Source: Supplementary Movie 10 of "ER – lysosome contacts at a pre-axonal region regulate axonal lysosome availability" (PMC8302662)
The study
The authors use cultured rat hippocampal neurons to ask how the endoplasmic reticulum (ER) relates to the size, movement and distribution of lysosomes in the cell body and axon. P180 is an ER protein that has binding domains for microtubules and for the motor kinesin-1.

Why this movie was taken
To look at lysosomes in the soma of live neurons (day 7 in vitro) in which P180 is knocked down by shRNA. LAMP1-GFP (green) marks late endosomes and lysosomes; SirLyso (magenta) marks active cathepsin D, so mature lysosomes carry both. A fill shows the cell shape (background white, cell dark). The opening view has single-channel LAMP1 and SirLyso panels in inverted grey at left, a large merge, and an inset with fill; the closing view has a merge with fill beside a merge with the cell outline dashed. An orange dashed box marks the pre-axonal region, the part of the soma just before the axon. Spinning-disk confocal; related recordings were 1 frame per s for 300 s, but timing is not printed in the frames seen. Scale bars 5 µm.

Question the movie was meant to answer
In neurons lacking P180, what do lysosomes in the soma and pre-axonal region look like, where are they, and how do they behave over time?

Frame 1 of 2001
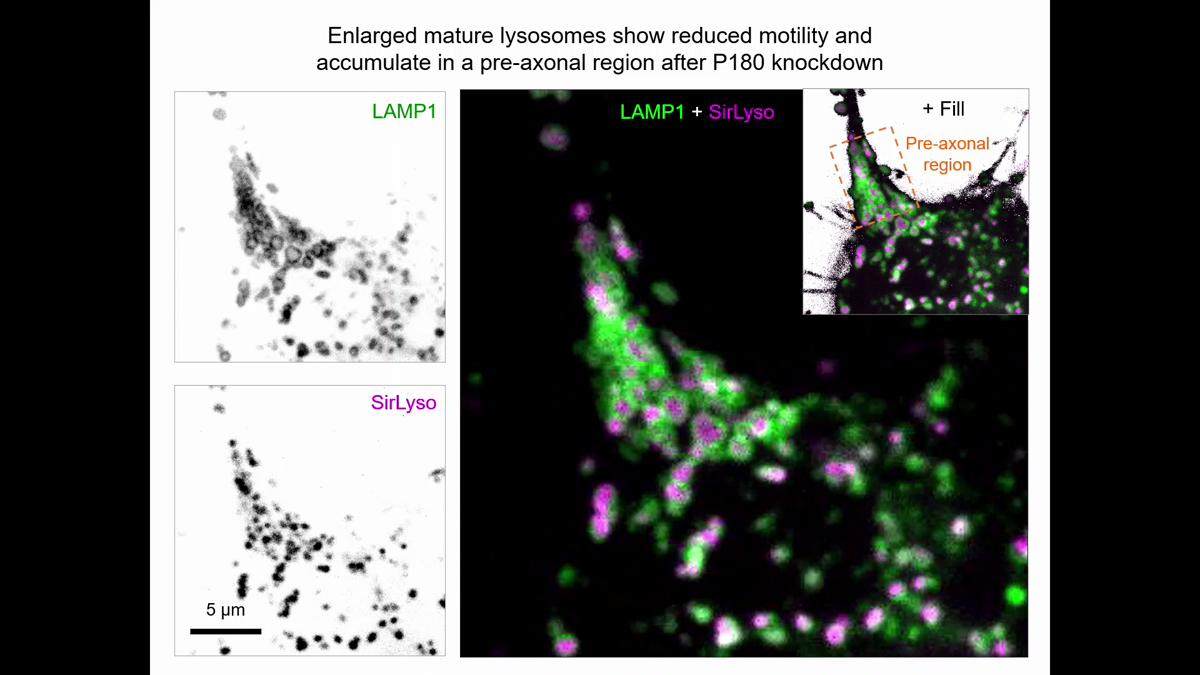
This is the cell body of a rat hippocampal neuron, with its axon leaving through a tapering pre-axonal neck. Late endosomes and lysosomes carry LAMP1 in their limiting membrane, and those with active cathepsin D in the lumen also bind SirLyso. In neurons generally, kinesins such as kinesin-1 carry lysosomes along microtubules into the axon, dynein brings them back, and contacts with ER tubules can promote lysosome fission, which keeps them small enough to travel. P180 is an ER protein that binds both microtubules and kinesin-1, so removing it tests whether the ER helps set lysosome size and exit into the axon.

In this knockdown cell, lysosomes are already packed into the pre-axonal neck, while those in the rest of the soma are scattered singly or in short clusters. Several at the base of the neck are swollen to about 1 µm, with LAMP1 rings around SirLyso-filled lumens, so they are mature and enlarged yet still hold active protease. Only a few lie farther along the axon. This pattern would fit failed fission, stalled entry, or both, but one frame shows neither motion nor a control cell; the movie's title claims reduced motility, which the coming frames must test.

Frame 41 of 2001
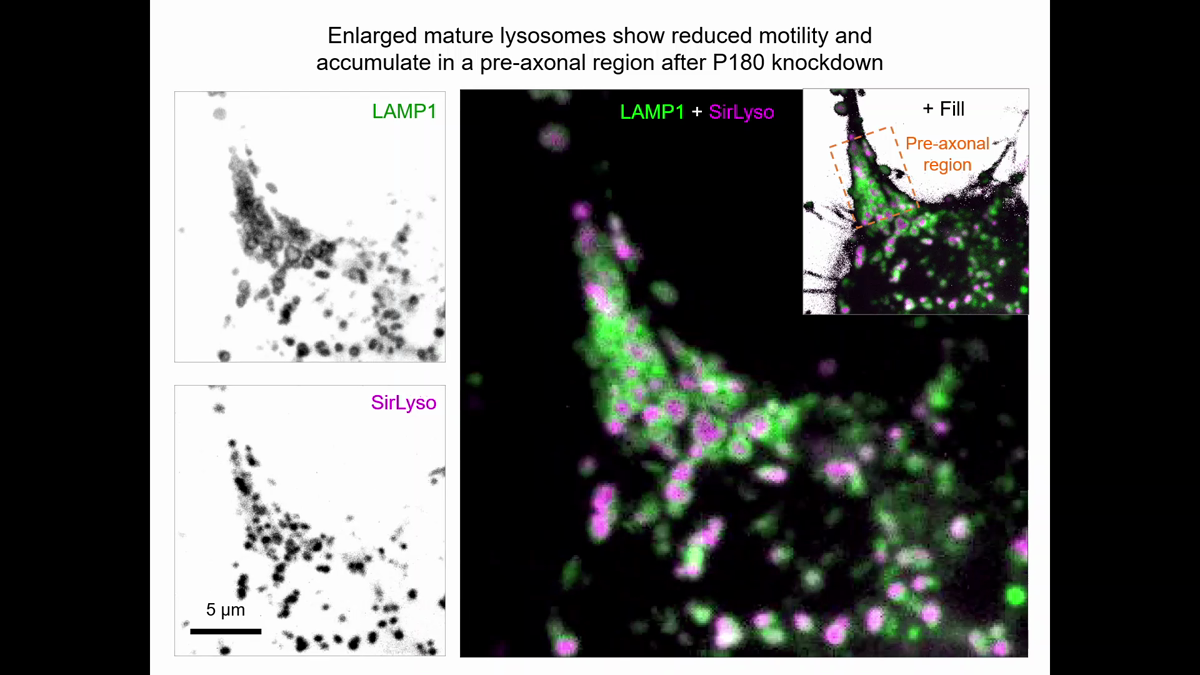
The mature lysosomes at the base of the pre-axonal neck look the same as before because the movie has barely started: it holds its opening image until about frame 40, so almost no biological time has passed. The largest, angular lysosome and its ring-shaped neighbours keep SirLyso-filled, LAMP1-bounded lumens, and the short chains in the nearby soma persist, but this is not yet evidence for reduced motility.

The first running image does show one local difference. At the axonal end of the neck, the elongated lysosome now has a waist between a small lobe facing the axon and a larger, SirLyso-rich body. That could be a constriction that precedes fission, or two lysosomes lying end to end. Some faint LAMP1 carriers in the soma also shift or come into view, probably late endosomes or less degradative lysosomes, although a change of image quality could account for part of this. Crowding, tethering or weak kinesin engagement in the cluster cannot be separated until real time passes.

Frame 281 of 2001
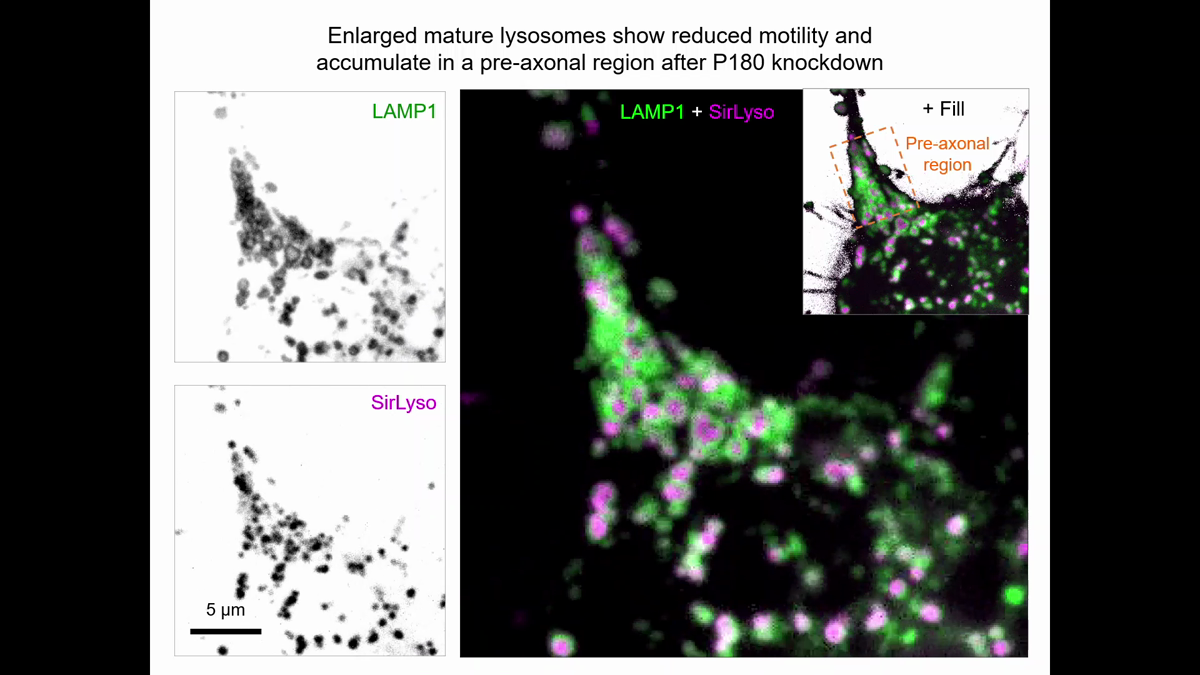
A small mature lysosome leaves the pre-axonal neck and runs into the axon while the enlarged ones at the base stay put. The waisted lysosome at the axonal end comes apart early, and its axon-side lobe, about 0.5 µm wide and positive for LAMP1 and SirLyso, pauses beside the remaining body. It then advances about 1.3 µm from roughly frame 229 to 277 and darts onward. At the end its two signals are displaced along the axon, as expected for one organelle moving fast between exposures of the two channels. The separation could be fission or the parting of two touching lysosomes; a thin LAMP1 process left on the remaining body, pointing after the departing lobe, makes a stretched membrane bridge plausible.

Axonal entry, probably driven by a plus-end kinesin, therefore still works for at least one small degradative lysosome in this cell. The large angular lysosome and its neighbours keep their order and their SirLyso-filled lumens, and the paired lysosomes in the nearby soma barely shift, so the hold-up looks selective for large or crowded lysosomes.

From the soma side of the cluster, a thin LAMP1 strand with little SirLyso becomes more continuous along the cell margin. It could be a membrane tubule or a row of small carriers on one microtubule track.

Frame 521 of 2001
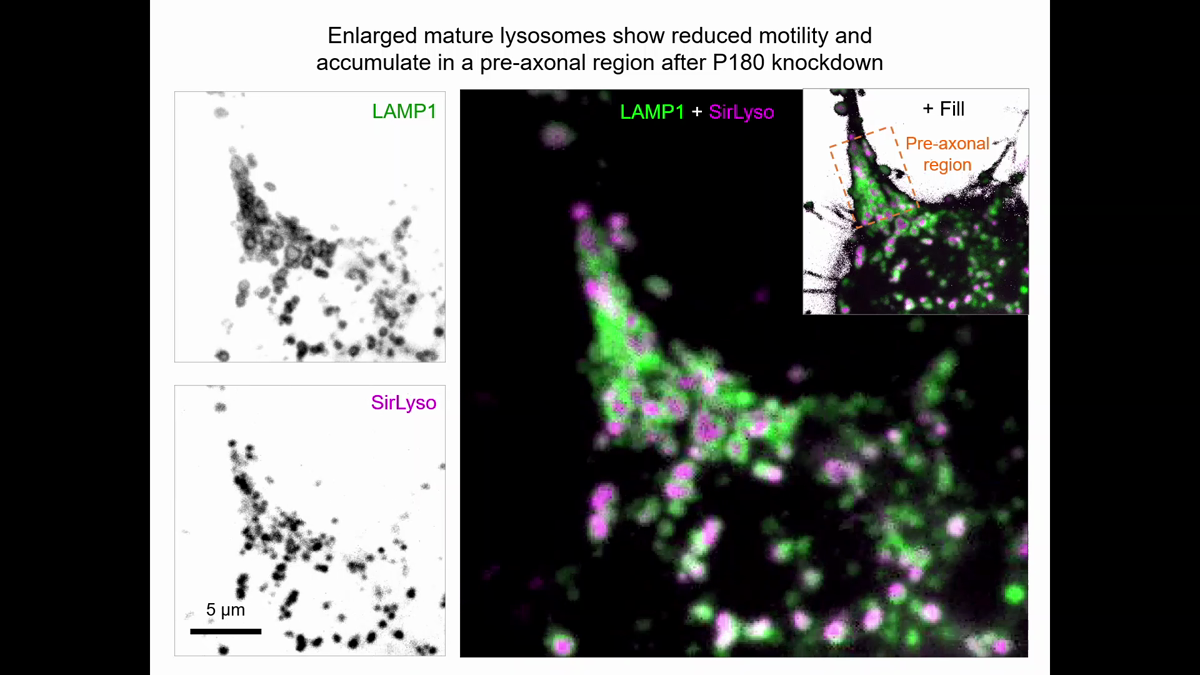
The large mature lysosomes at the neck base remain held while smaller membranes move around them. The angular lysosome and its ringed neighbours keep the same order and their SirLyso-filled lumens, so this longer hold strengthens the reduced-motility reading. Late in the interval, small LAMP1-rich, SirLyso-poor carriers brighten or arrive along the cluster's upper edge, and carriers deeper in the soma regroup. Motors therefore probably still work, and size, crowding or weak ER-microtubule coupling could explain the selective hold-up.

The small mature lysosome that was running along the axon continues away from the soma and leaves the imaged stretch within the first few frames, so its loss is transport, not defocus.

Where the neck narrows into the axon, the remaining elongated lysosome shows two SirLyso spots, then one body again, then two. This reversal makes two apposed lysosomes turning against each other more likely than a single fission, and neither advances up the axon.

The thin LAMP1 strand persists, which makes a passing convoy less likely and favours a stable tubule or slow carriers lined up on a track.

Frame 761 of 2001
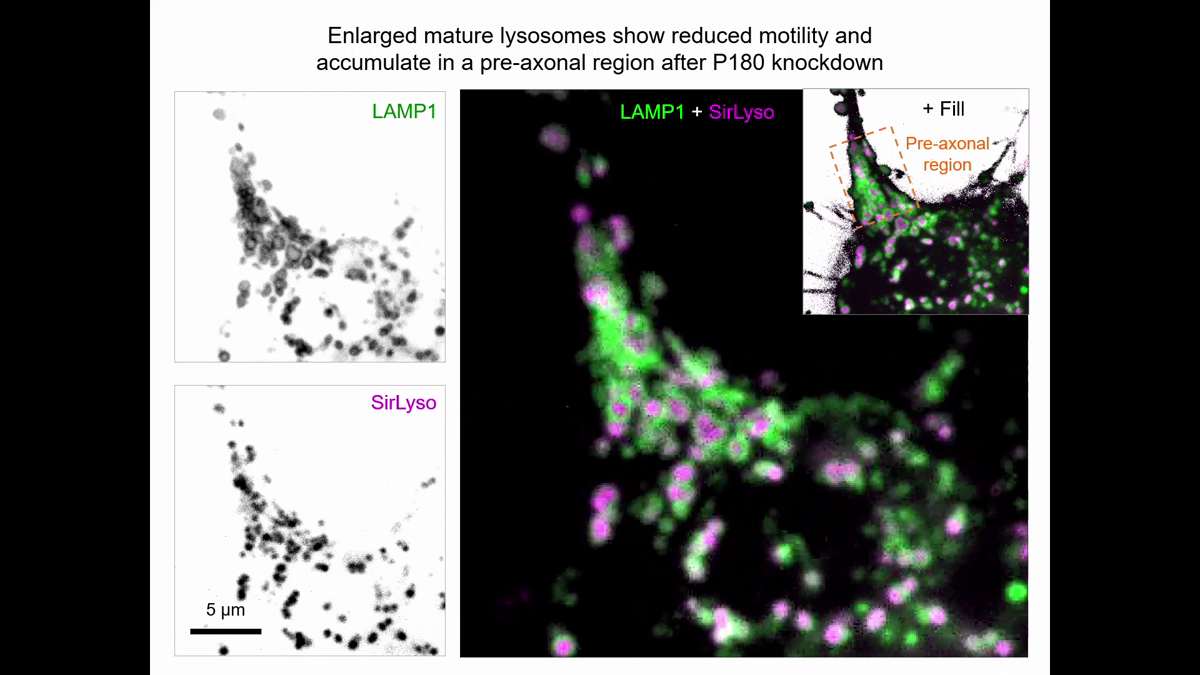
Lysosomes and related carriers now come back along the axon toward the neck, while the enlarged mature lysosomes stay confined at its base. A small LAMP1- and SirLyso-positive lysosome enters from the far end of the imaged axon, travels about 2.5 µm somaward between roughly frames 677 and 725, pauses just short of the neck, then reverses at the end. Its inward run is probably dynein-driven, and the turn suggests that opposing motors are both available on it. A second, LAMP1-rich and SirLyso-poor carrier follows on a neighbouring path, runs inward, stops, and is moving inward again as the interval closes. None of these comes out of the cluster, so this traffic shows a working axon rather than release of held lysosomes.

The angular lysosome and the ringed ones beside it keep their order and SirLyso-filled lumens, so weak displacement now looks like a lasting state. The pair at the axonal end also stays.

At the cluster's outer margin, LAMP1-rich, SirLyso-poor membranes become more elongated, probably stretched or aligned along microtubules. In the nearby soma, a SirLyso-rich lysosome again looks broad and two-lobed; incomplete fission, docking of a neighbour or rotation could explain this. The thin LAMP1 strand still persists.

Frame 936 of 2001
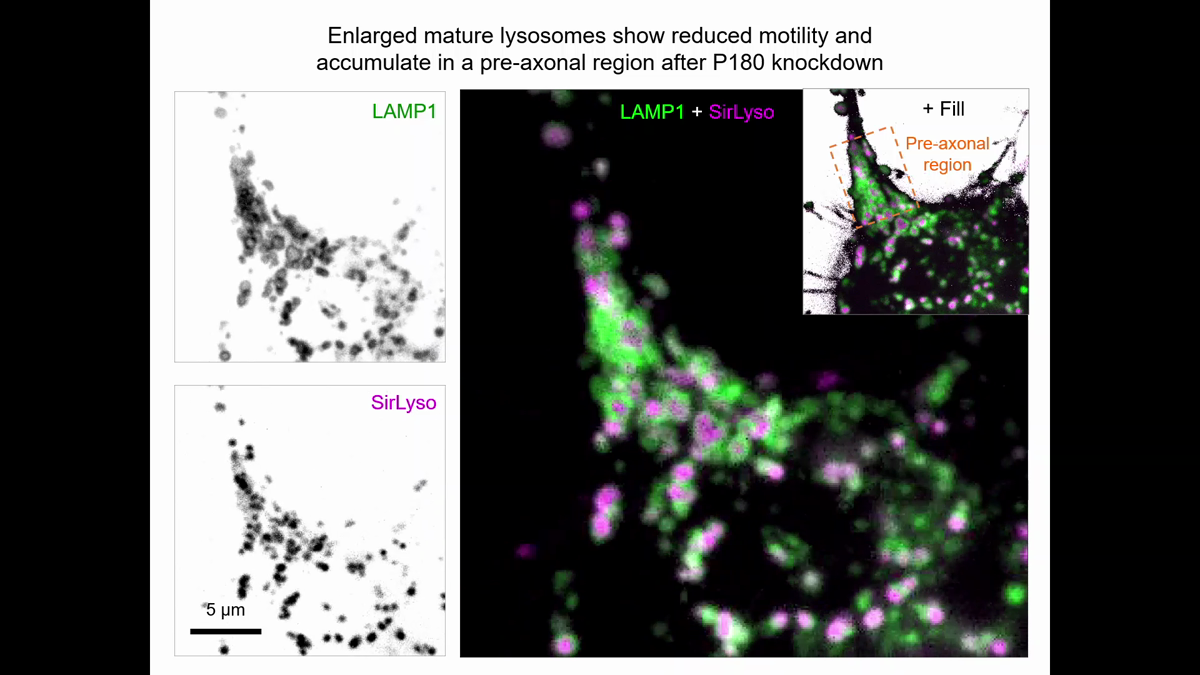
A LAMP1-rich, SirLyso-poor carrier returns from the axon into the packed neck, while the enlarged mature lysosomes at its base still do not move out. The carrier reaches the neck entrance near frame 770, settles between the lysosomes there by about frame 800, and moves deeper among them near frame 850, so membrane can still be delivered into the cluster. Its SirLyso-positive companion reverses and goes about 1 µm outward, turns back near frame 830, and then shuttles in the axon to the end. This back-and-forth fits a contest between kinesin and dynein, with no net exit.

The angular lysosome and its ringed neighbours keep their order and SirLyso-filled lumens. The two-lobed lysosome in the nearby soma alternates between compact and broad, so rotation or loosely apposed neighbours now seem more likely than progressive fission. Deeper in the soma, a compact LAMP1 and SirLyso group loosens into a ring of small LAMP1 carriers. The thin LAMP1 strand looks continuous, then beaded, suggesting a flexing tubule or carriers shifting along a shared track.

SirLyso spots with little LAMP1-GFP flash outside the cell margin, as they did earlier. They probably lie in processes of untransfected neighbours, since SirLyso also enters those cells, so they should not count as escape from this cluster.

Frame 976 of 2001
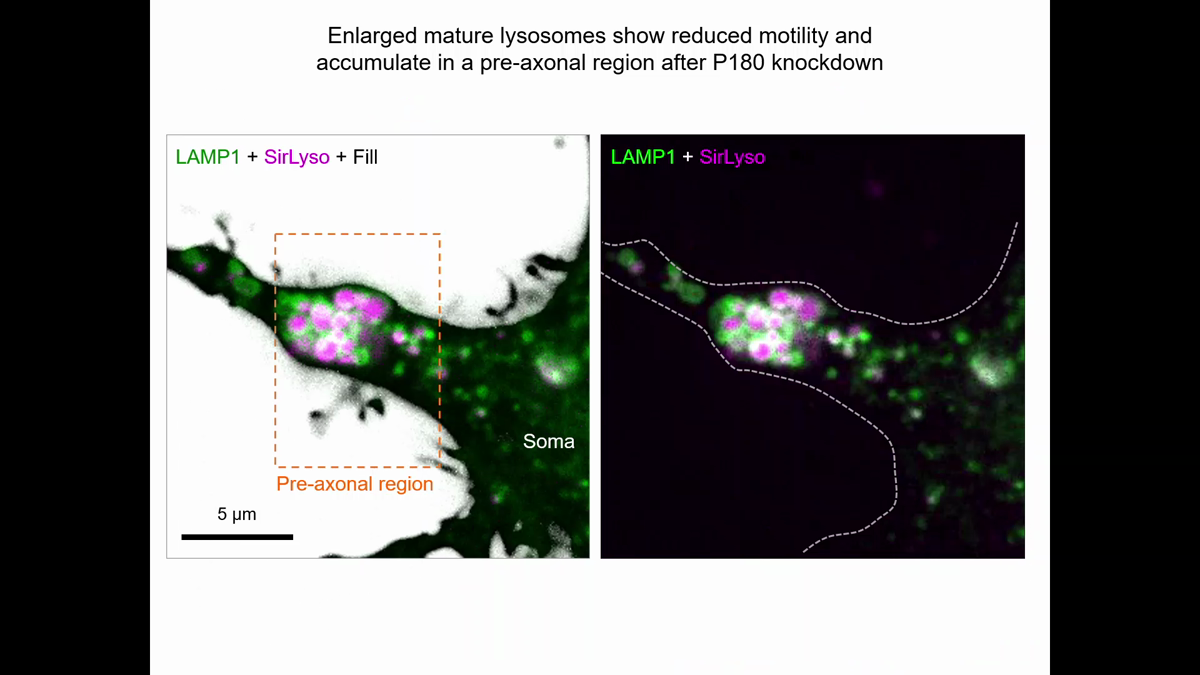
The movie now turns to what appears to be a second P180-knockdown neuron, where the same defect takes a more extreme form, so differences from the last view are not movement. Mature lysosomes, many close to 1 µm across, have gathered into a compact ball about 5 µm long that nearly fills the width of the pre-axonal neck. Their SirLyso-filled lumens press against one another within LAMP1 membrane. The nearby soma holds mostly small, scattered LAMP1 carriers, with a few small SirLyso-positive ones trailing behind the ball.

That polarity suggests lysosomes can still be brought to the axon entrance but fail to continue, probably through lost ER-kinesin-1 coupling, crowding or both. Physical jamming is plausible here, although a cluster may also be tethered.

Just beyond it, the axon contains LAMP1-rich, SirLyso-poor organelles, one about 1 µm wide. This weakens my earlier suggestion that size alone selects what is held, though their direction of travel is unknown. Motility in this cell remains untested.

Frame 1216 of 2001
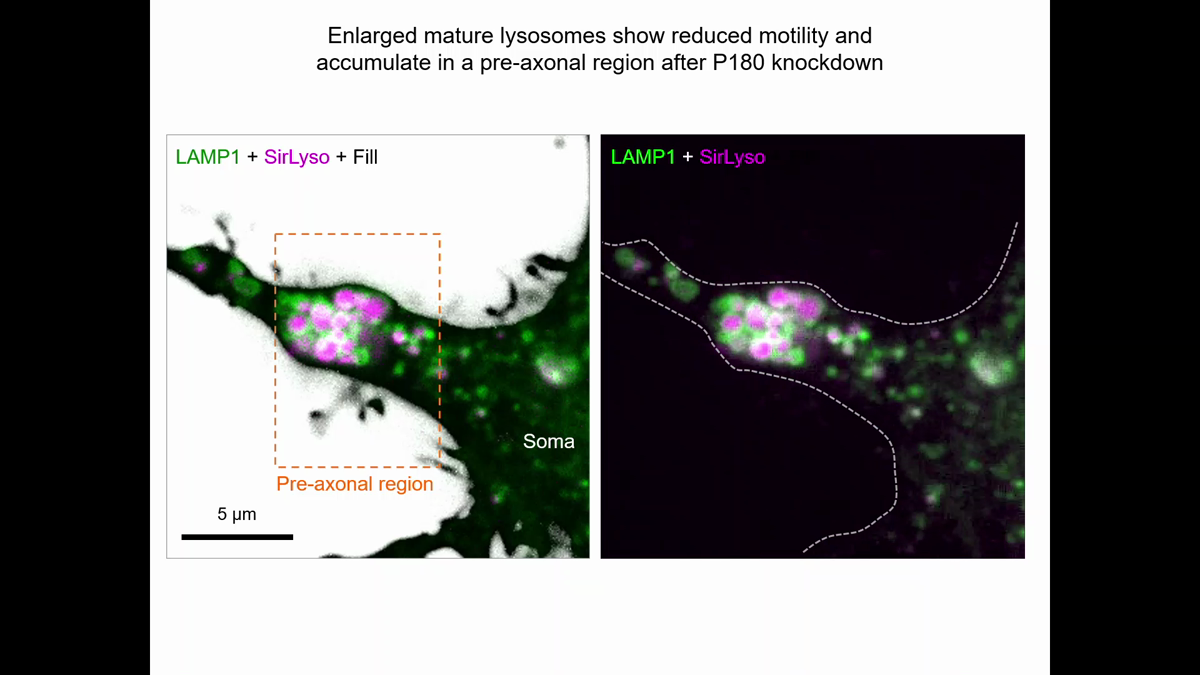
The packed ball of mature lysosomes behaves as one held unit. Its lysosomes keep the same neighbours and SirLyso-filled lumens throughout, and none separates into the axon or back toward the soma. This gives the second cell its first evidence of low motility; only the outlined view reports it, since the fill view is a still image. Mutual crowding, a shared tether or weak motor engagement would all give this result.

The small SirLyso-positive lysosomes trailing behind the ball also stay in nearly the same arrangement, and many small LAMP1 carriers in the soma barely move. Low motility is therefore not confined to enlarged lysosomes, although the real time elapsed is unknown.

In the axon just beyond, a small LAMP1 carrier that lies against the large LAMP1-rich, SirLyso-poor organelle parts from it and drifts about 0.6 µm away from the ball. It could be a bud released by fission or a separate carrier that was only touching. The large organelle itself shifts by roughly 0.2-0.3 µm early on, then largely stays there, which could be a brief motor step or passive jostling but is too little to count as axonal transport.

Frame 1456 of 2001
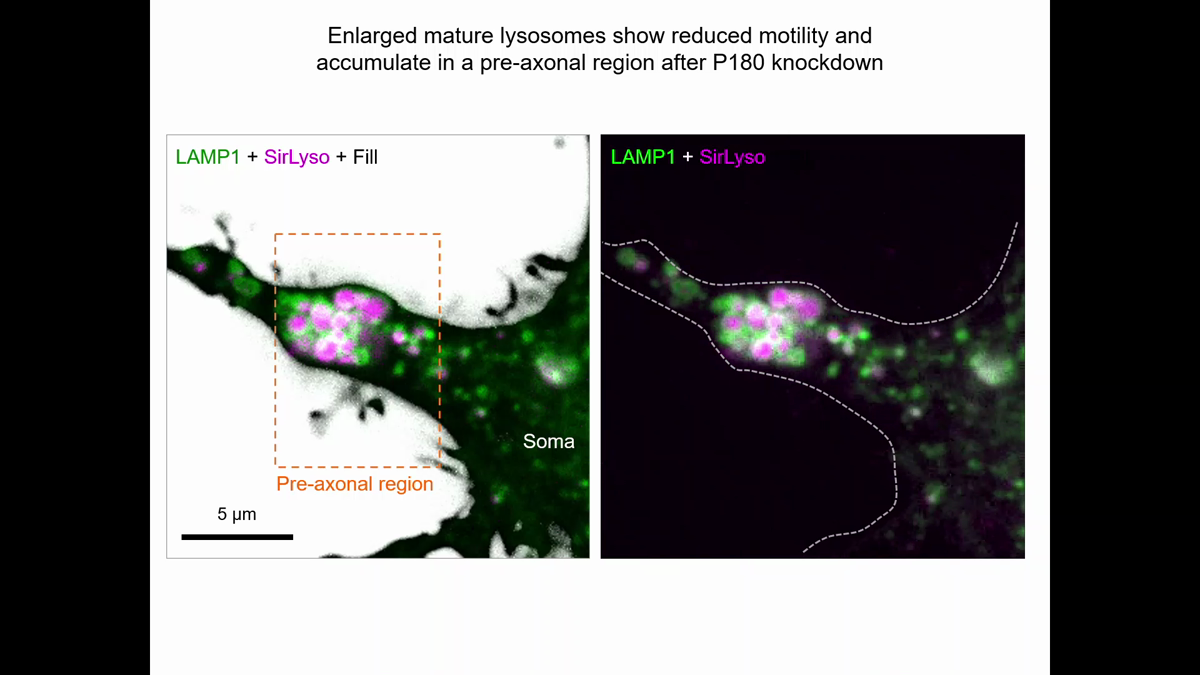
The ball of mature lysosomes remains held in the pre-axonal neck. Individual SirLyso-filled lumens and the LAMP1-rich membranes around them can still be matched one to one, so the lysosomes neither exchange places within the ball nor leave it. With free diffusion or vigorous motor pulling, some neighbour exchange would be expected, so tight packing or a shared tether now looks more likely than loose association.

The SirLyso-positive lysosomes trailing behind the ball and the large LAMP1- and SirLyso-positive body deeper in the soma also hold position. Among the small LAMP1 carriers between them, a few shift or brighten locally, but none makes a resolved run toward the axon, so this cell looks quieter than the first.

In the axon, the large SirLyso-poor organelle goes from rounded to more irregular but makes no clear advance. It may be deforming or rotating in the narrow process, or be two apposed organelles; no fission is resolved.

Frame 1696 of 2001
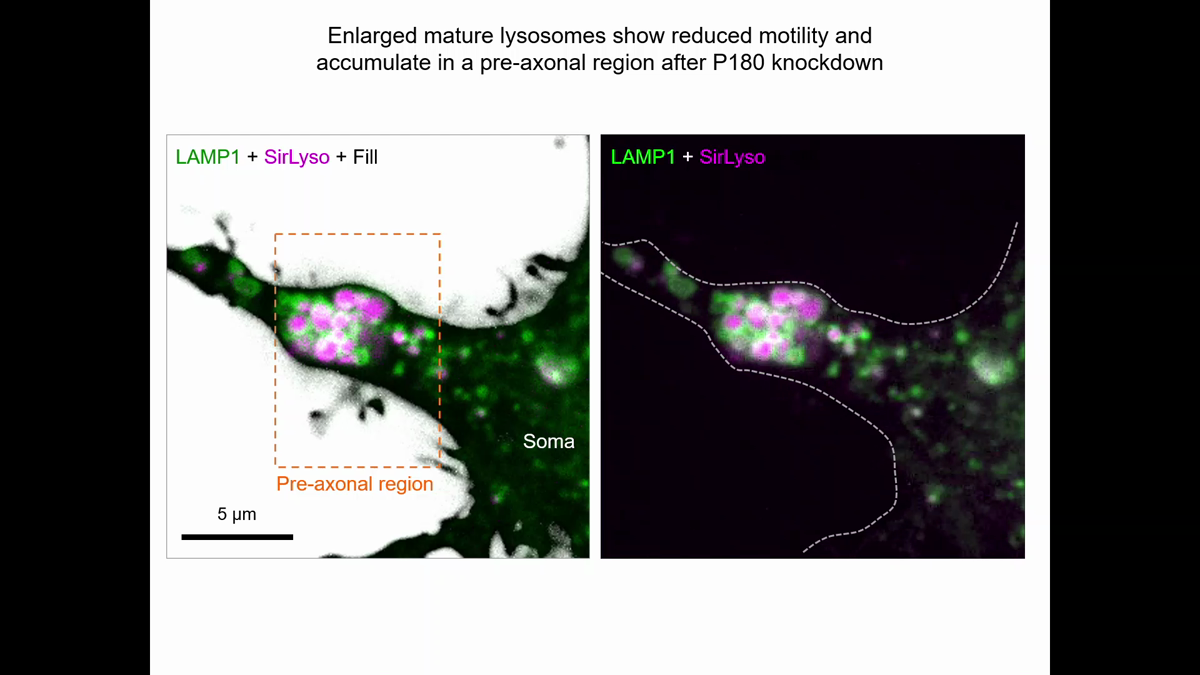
The second cell stays in the same held state. Every recognisable SirLyso-filled lumen in the ball keeps its neighbours, the small lysosomes trailing behind it keep their short chain, and the large body deeper in the soma does not move. Small LAMP1 carriers in the soma flicker or shift slightly, but none makes a resolved run into the neck. Because the hold-up includes small organelles outside the ball, jamming alone does not explain it well; weak motor engagement or tethering probably contributes, although this cell may also be generally less active.

In the axon, the large SirLyso-poor organelle and its LAMP1 neighbour remain pressed together with a notch still visible between them, which fits apposition or docking and gives no sign of fusion. Both they and the pair farther along shift outward by only about 0.1-0.2 µm. Slight movement of the axon or its cytoplasm is as likely as motor stepping at that scale, so these large axonal organelles also look stalled, even though they lie beyond the ball.

